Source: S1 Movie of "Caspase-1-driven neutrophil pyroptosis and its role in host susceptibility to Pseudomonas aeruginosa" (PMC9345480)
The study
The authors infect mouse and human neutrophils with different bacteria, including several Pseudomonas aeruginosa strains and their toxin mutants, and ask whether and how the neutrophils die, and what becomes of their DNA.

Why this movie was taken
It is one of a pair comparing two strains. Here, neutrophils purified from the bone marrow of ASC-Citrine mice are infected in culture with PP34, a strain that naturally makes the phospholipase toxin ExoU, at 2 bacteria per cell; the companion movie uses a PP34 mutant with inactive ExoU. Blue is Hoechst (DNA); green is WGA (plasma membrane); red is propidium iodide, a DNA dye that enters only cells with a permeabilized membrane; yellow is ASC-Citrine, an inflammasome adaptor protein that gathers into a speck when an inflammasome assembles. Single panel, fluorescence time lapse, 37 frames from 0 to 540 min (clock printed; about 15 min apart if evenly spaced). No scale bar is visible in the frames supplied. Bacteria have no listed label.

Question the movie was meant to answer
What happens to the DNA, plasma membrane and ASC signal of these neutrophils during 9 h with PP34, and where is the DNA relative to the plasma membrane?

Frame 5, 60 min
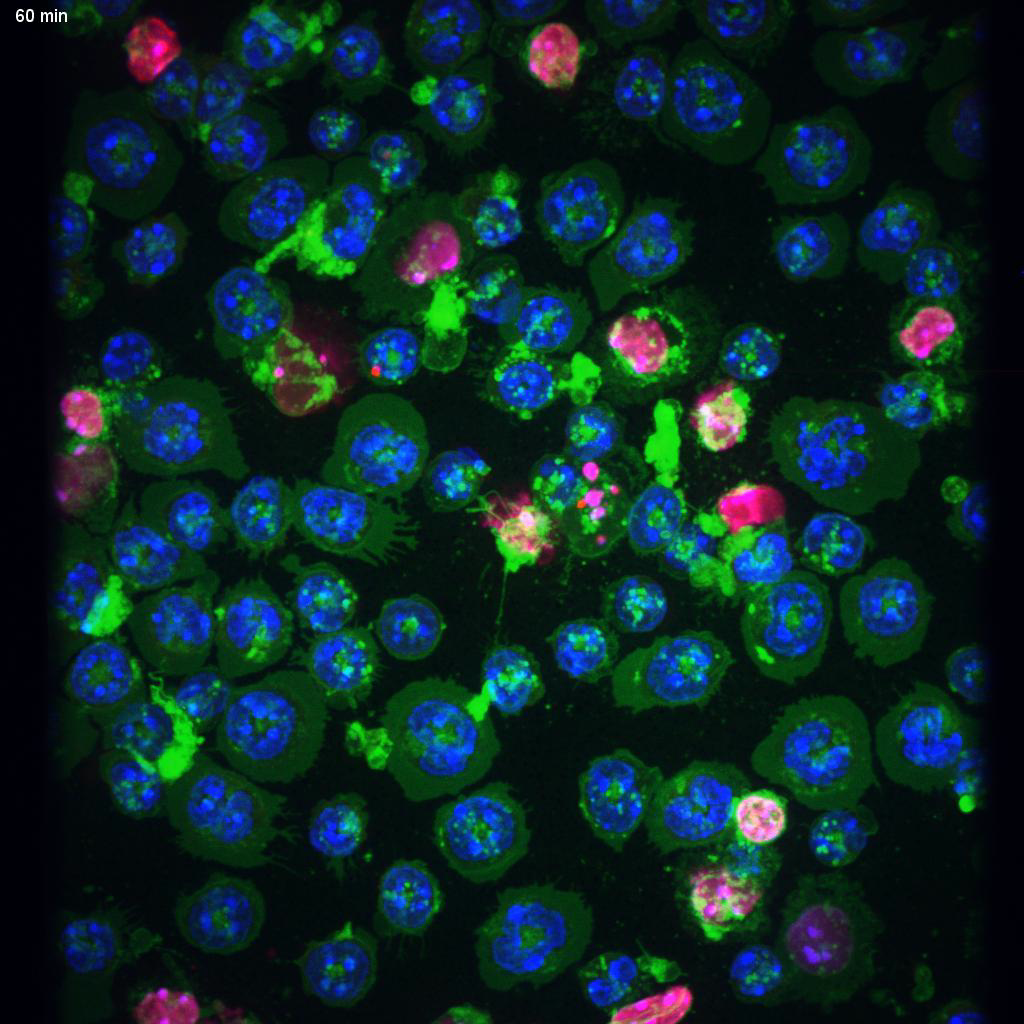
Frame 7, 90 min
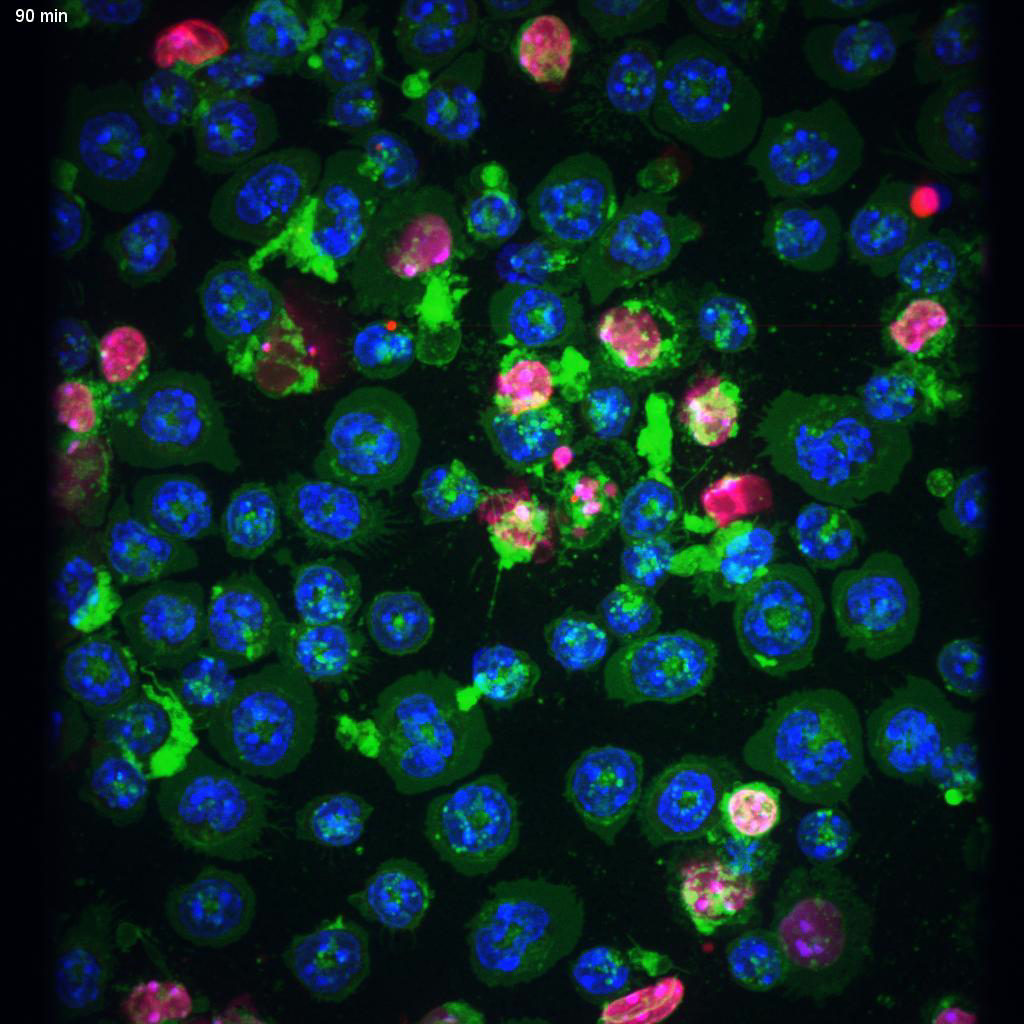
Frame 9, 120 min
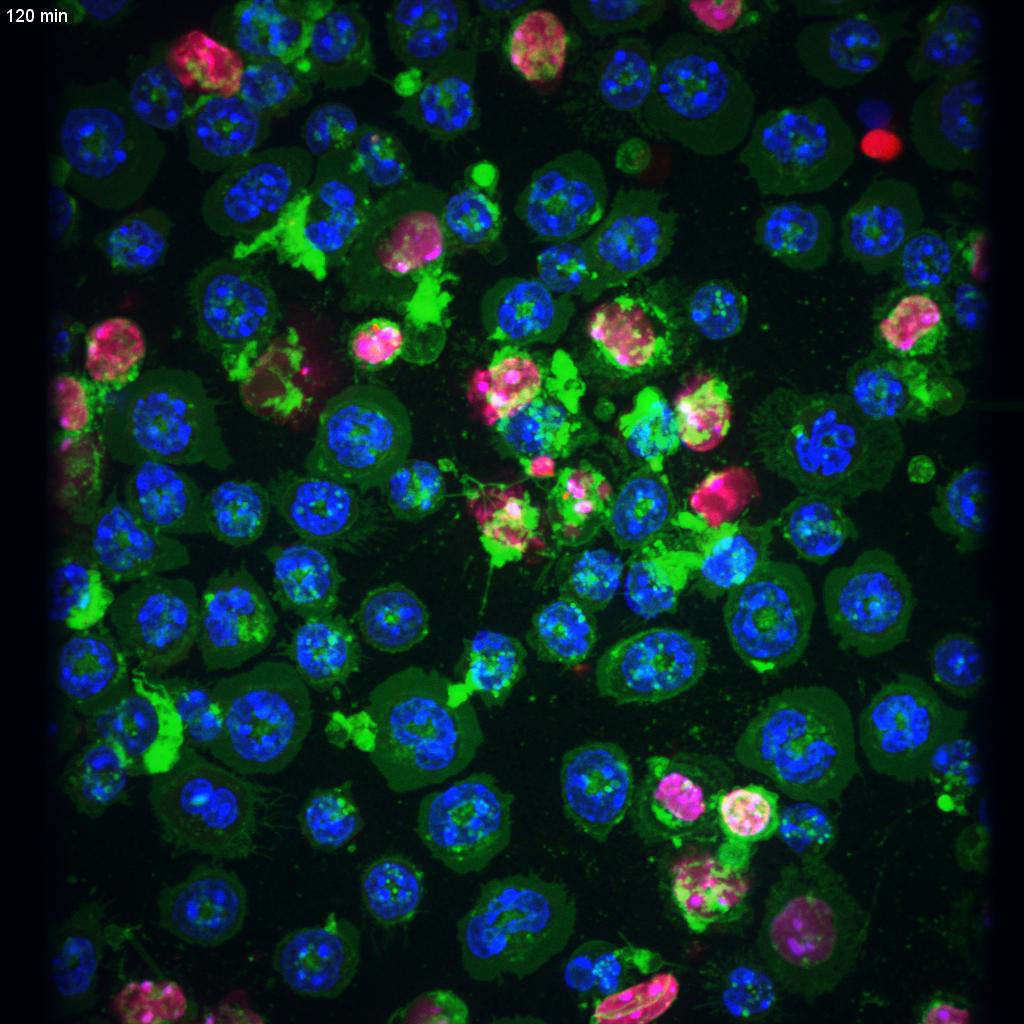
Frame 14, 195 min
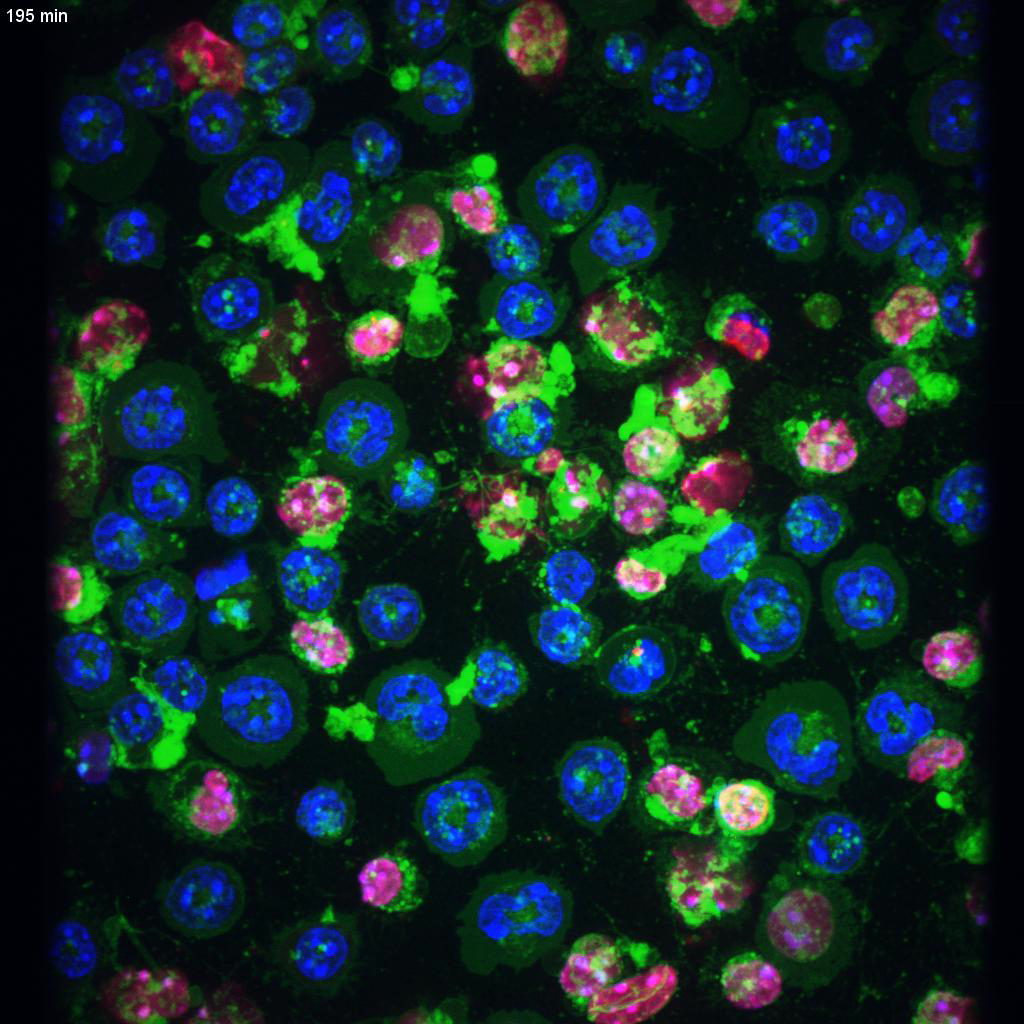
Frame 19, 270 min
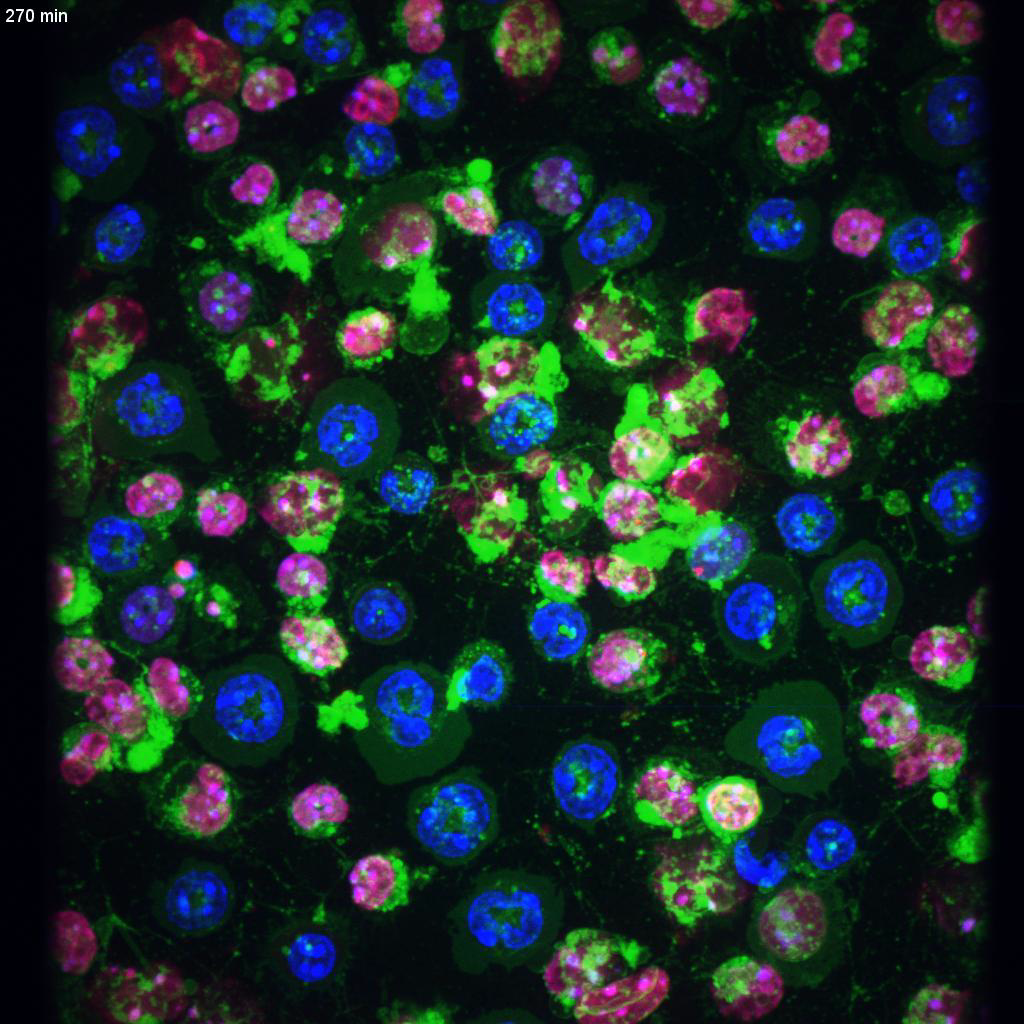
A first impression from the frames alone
WGA builds up around and over nuclei after lysis, so the rim may no longer be only plasma membrane. Seen: freshly stained nuclei gain bright WGA puncta or rims close around the DNA, and older corpses become WGA-rich while the smooth wide outline fades. Established: WGA binds sialic acid and GlcNAc, including O-GlcNAc on nuclear pore proteins, and can reach internal membranes and granules once a cell is permeable. Inference: part of the rim used to judge whether DNA is inside or outside the cell could be nuclear envelope or granule membrane. DNA passing that rim would then show nuclear exit rather than cell exit, which bears directly on the movie's question.

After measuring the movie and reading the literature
Membrane dye also gathers at nuclei after lysis
When an infected neutrophil becomes leaky, the lectin used to mark its outer membrane starts to brighten on and around the nucleus, and in one clear cell it forms an inner ring around the DNA well inside the cell edge.

What cannot be settled comes first. No lamin, nucleoporin or second plasma-membrane marker was imaged, and I found no protocol saying whether lectin stayed in the medium. So what the stain binds after lysis is inferred. My field-wide test of nuclear versus cell exit failed to separate the two strains and leaned against the idea as a common event: of 42 cells, 14 had DNA beyond the WGA-rich zone, and 12 of those also passed the old footprint.

The observation itself holds. The movie uses wheat germ agglutinin as plasma membrane marker, and the paper counts DNA crossing it as extracellular. I aligned tracked nuclei to their own propidium entry. Lectin signal over the nucleus was steady or falling before, then rose in 49 of 49 cells, by a median 1.8-fold after eight frames; cells that never took up propidium dimmed. Around isolated nuclei the DNA-edge zone doubled in 34 of 34, and summed signal in a fixed disc rose 1.6-fold in 34 of 34, while the zone outside was level or slightly lower. That favours added or newly visible dye over simple folding, though membrane drawn in from farther out is not excluded. An intensely propidium-stained body is nearly black in green, so bleed-through is not the cause in this movie. The mutant-strain movie shows the rise in 23 of 23, with possible colour spill.

A crisp rim is not the rule: only 11 of 35 corpses had an edge clearly brighter than the nuclear core. Puncta and patches dominate, which fits granules, internal membranes or debris at least as well as nuclear envelope.

One flat cell is telling. As propidium enters, a closed ring forms at the nuclear edge, well inside a wide WGA sheet that persists. DNA coincides with this ring until frame 36 and spreads past it in frame 37. Here the ring is not the cell's outer edge. Whether the DNA then stayed inside the cell is unknown; the imperfect footprint mask placed 18% of it outside.

For the paper the consequence is modest. Its arrowed cell spreads DNA into formerly empty space, and electron microscopy scores extracellular DNA without the lectin. WGA crossing is ambiguous in at least one cell; the strain contrast is not shown to be wrong.

The paper does not discuss the gain. The nearest paper opened already separates nuclear tearing from membrane rupture in NETosis, and lectin action on isolated nuclei is known. What is left as new is the gain timed to lysis, in this assay, and a single nested ring.

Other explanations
(1) Plasma membrane collapsing and rounding over the nucleus (about 15% as main cause). For: projected images; retraction is common in dying neutrophils; slight sheet loss at 12-18 px. Against: summed disc signal up 1.62x in 34/34, and ring plus sheet coexist in the flat cell. Membrane drawn in from beyond the disc is not excluded.
(2) WGA sticking to released DNA, granule protein, debris or bacteria (about 25% contribution, mainly late). For: filaments and clumps appear late; signal rises for hours; core gains as much as edge. Against as sole cause: starts with PI.
(3) Dye already taken up by living cells and redistributed or brightening (plausible for puncta, present in frame 1); not tested.
(4) PI/Citrine bleed-through (under 5% in S1; not excluded as contributor in S2).
(5) Focus, gain or bleaching drift (under 5%): background flat, rise aligned to each cell's own PI time, non-dying cells fall.

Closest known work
Nearest opened: PMC6138659 (passages): in NETosis lamin B1 tears, chromatin swells, then the cell membrane ruptures, with membrane marked by PKH26. Same: nuclear exit and cell exit are separate events. Differs: no WGA gain in the passages read, other stimuli. PMC1481536 (opened by passages): WGA treatment of isolated nuclei blocks actin assembly at their outer face; same: accessible nuclear-surface binding; differs: no dying cells, no WGA ring imaged. Not opened, abstracts only: PMC5710917 (WGA and pore protein POM121), PMC5501588 (WGA binds O-GlcNAc proteins), PMC11984736 (P. aeruginosa and neutrophil membrane rupture). PMC7132277 was unavailable; the rebuttal summarises it. Left as new: the PI-aligned WGA gain in these infected neutrophils, and one nested ring.

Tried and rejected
Late DNA against the pre-lysis WGA footprint. S1: median 9% of DNA area outside, >5% in 27/42, >15% in 16/42. S2: median 14%, >5% in 11/14, >15% in 6/14. DNA beyond the WGA-rich zone by >10%: S1 14/42 (12 of them also >=5% outside the footprint, 2 not); S2 2/14 (both outside). The first measure fails to separate the strains and even ranks S2 higher; masks had holes over nuclei, merged neighbours and were cut by the box. The numbers lean against 'nuclear exit only' as a common event, so no frequency is claimed. The universal-rim version was rejected (11/35 at +8). Bleed-through and gain drift rejected for S1 only. Searches for WGA on nuclei of dying cells gave no direct match.

